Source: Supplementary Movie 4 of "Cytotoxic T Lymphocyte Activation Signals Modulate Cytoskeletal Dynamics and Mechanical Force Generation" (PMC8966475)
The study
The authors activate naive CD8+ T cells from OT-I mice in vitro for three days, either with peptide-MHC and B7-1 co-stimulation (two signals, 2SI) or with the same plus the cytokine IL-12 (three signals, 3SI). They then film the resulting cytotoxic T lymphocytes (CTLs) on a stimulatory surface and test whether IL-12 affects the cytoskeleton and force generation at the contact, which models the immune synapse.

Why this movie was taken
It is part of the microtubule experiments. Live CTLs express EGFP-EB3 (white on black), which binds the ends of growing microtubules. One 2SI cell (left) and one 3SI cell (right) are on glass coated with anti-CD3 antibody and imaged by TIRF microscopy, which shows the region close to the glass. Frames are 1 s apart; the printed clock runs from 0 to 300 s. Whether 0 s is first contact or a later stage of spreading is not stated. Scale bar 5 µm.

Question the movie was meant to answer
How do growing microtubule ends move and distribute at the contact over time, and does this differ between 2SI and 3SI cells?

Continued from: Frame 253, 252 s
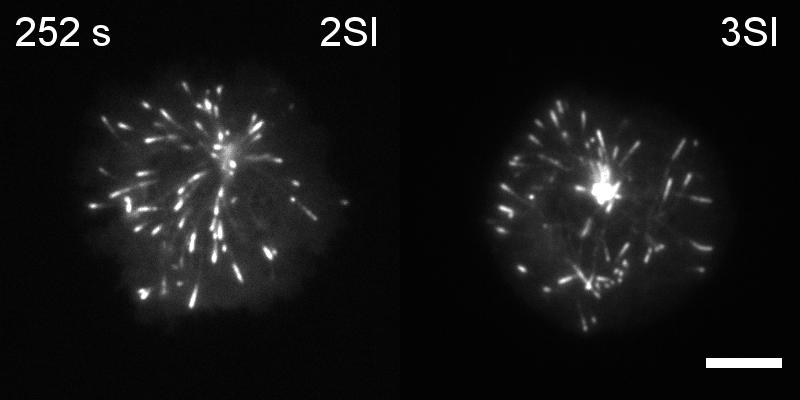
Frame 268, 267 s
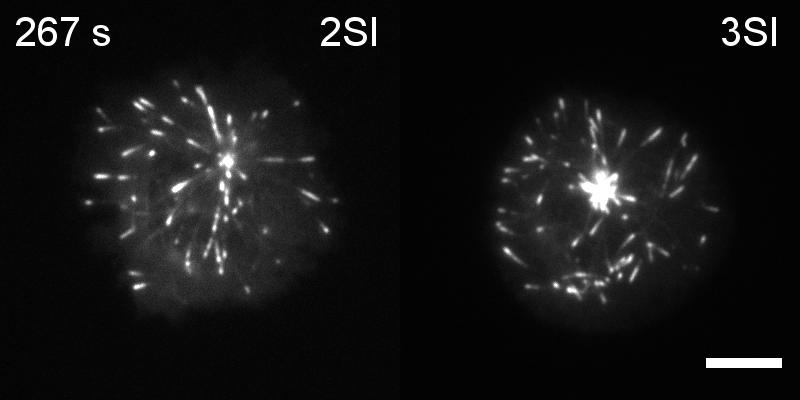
Both centrosomes launch fresh growth while many older peripheral ends stop. The 3SI focus opens by 267 s into a star of short comets pointing in most directions, without shifting. In the 2SI cell, the earlier haze thins and leaves a compact knot of puncta, so clustered new ends now explain that brightening better than a centrosome settling closer to the membrane.

In the 2SI cell, ends file along one path toward the nearest margin, while a lateral end advances at about 0.14 µm/s. Beside the opposite lateral margin, two ends meet at right angles and form a clear cross by 257 s; one grows on at about 0.1 µm/s, while the other stops there and loses EB3. The same crossing thus ends growth for only one of them. One far-side pair of stalled ends loses EB3 by 262 s, but another stretches sideways and persists near the edge. Stalling therefore still ends differently even within the same region.

In the 3SI cell, the far-side-band ends disappear by 260 s. The nearby star becomes a sideways row, suggesting that microtubules there again turn along the cortex or one another instead of reaching the edge.

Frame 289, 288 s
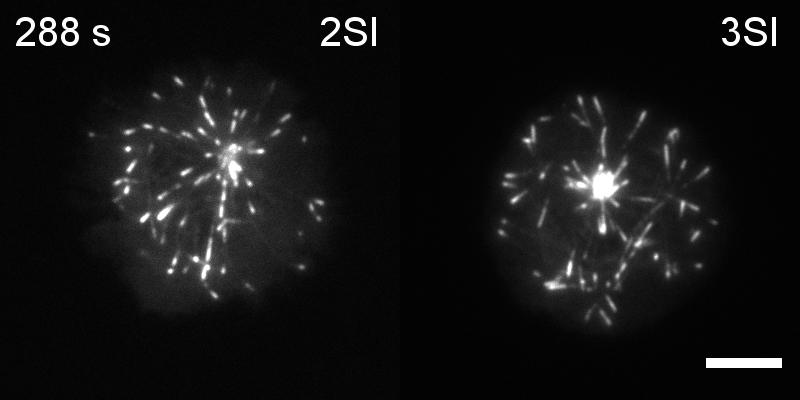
Microtubules in both CTLs keep following one another along shared paths, and one 2SI end growing across the radial array is turned onto such a path. It approaches the file running from the focus to the far side at about 0.25 µm/s, meets it by 280 s, passes through slowly and by 285 s bends toward the far margin alongside it. The crossed microtubules may therefore deflect it rather than stop it. Nearby, a blunt, bright tip creeps at only about 0.06 µm/s without losing EB3, fitting slow growth, perhaps by several ends together. Toward the nearest margin, two ends merge into one line, advance at about 0.12 µm/s and fade. The 2SI focus separates into lingering haze and departing comets, some entering the previously sparse lateral sector.

In the 3SI cell, ends re-enter the far-side band, slow and splay into a V near the edge, so the losses by 260 s were temporary. Others line up beside the oval, while one grows from the nearly stationary focus toward it. Neither cell settles into a fixed array.

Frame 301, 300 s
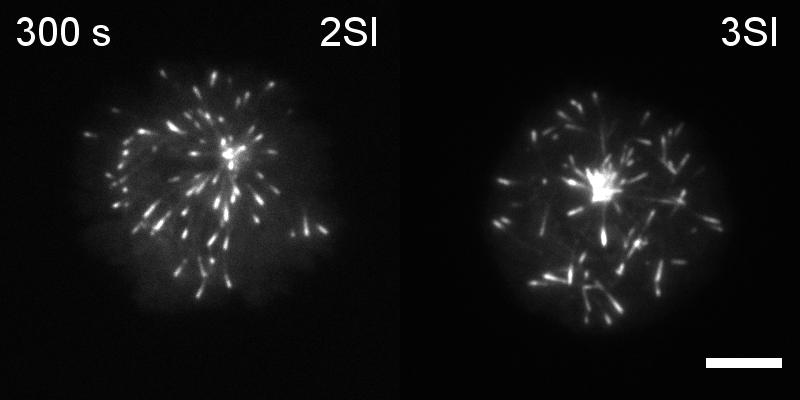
By the end of the movie, both CTLs still explore the contact from a docked centrosome that hardly moves over these last seconds, without building a lasting track.

In the 2SI cell, the far-side file breaks into separate, diverging comets, leaving a mostly radial fan. The end that crossed it dims by about 292 s, but a comet continues outward from the same place after 294 s, so the crossing did not clearly end its growth. The blunt tip advances about 0.8 µm by 294 s, then nearly halts and thins. In the sparse lateral sector, one end grows at roughly 0.15 µm/s, while a dot appearing nearby at 294 s stretches into a comet, again fitting arrival from above or resumed growth.

In the 3SI cell, fresh rays leave the focus and one comet creeps toward the oval at about 0.07 µm/s. Far-side-band ends stall near the edge as another approaches, and ends still cross near the margins. This array looks less radial than the 2SI one, but attributing that to IL-12 requires tracking many cells.

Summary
Each CTL has docked a probable centrosome at the anti-CD3 contact, and microtubules grow from it toward the edge while EB3 marks their growing ends. Ends that advance do so mostly at about 0.1 µm/s, with bursts of 0.2 µm/s or more, then slow, stall or lose EB3 as fresh growth restarts centrally (99, 126, 207, 267 s). They also bend, cross and follow one another, so paths are shared only briefly. Detectable ends rise from about 31 to 49 in the 2SI cell, mostly within 30 s, and from 20 to 46 in the 3SI cell, mainly after 60 s.

The contacts reshape too. The 2SI margin nearest the focus draws back about 1.5 µm by 63 s and returns by 126 s; a far-side notch deepens until about 164 s and refills by 229 s. Growth retreats and returns with them. The 3SI margin nearest the focus recedes about 1.7 µm by 239 s.

Both foci shift about 2.5 µm overall, sideways in the 2SI cell and inward in the 3SI cell. The 3SI focus also enlarges and brightens, mostly from 84 to 190 s.

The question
Partly. The movie clearly shows how ends behave: they emerge around an off-centre focus, spread outward with continual turnover, and often stall before or at the margin (99, 179, 300 s). Growth speeds are similar in the two cells. Directions differ: in the last minute about two thirds of moving 2SI ends point within 30° of straight outward, against one third in the 3SI cell, where many cross or run tangentially, and this gap widens over time. Whether IL-12 causes it remains unanswered, because each condition has one cell, reporter expression and time since contact may differ, and ends above the TIRF layer are missed. Tracking many cells is needed.

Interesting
First, the 3SI focus moves inward while staying 5-6 µm from its receding margin (0, 179, 300 s), so its offset from the contact's centre falls from about 3.2 to 1.6 µm. The centrosome may be centring, or the contact may be reshaping around it. Its enlargement may mean more nucleation or descent. The shift is fairly certain, the cause is not. A centrosome marker with 3D imaging, plus dynein inhibition, would test this.

Second, some nearly stalled ends keep EB3 and later resume growth (2SI, 164–179 and 239–252 s), while neighbours lose it. In activated Jurkat cells, about 44% of ends reaching the periphery pause and 41% stay put while the shaft grows and buckles; the kinesin KIF21B promotes pausing, and its loss makes arrays less radial (PMC7817182). Similar control here is a guess. Two-colour tubulin and EB3 imaging with KIF21B loss would test it.

Third, the 3SI oval steers growth early but later admits ends (99, 229, 300 s); similar gaps lie beside the 2SI focus (84, 179, 300 s). A nucleus or large organelle pressing near the membrane, then lifting, is plausible but a guess. Nuclear and organelle dyes would identify it.

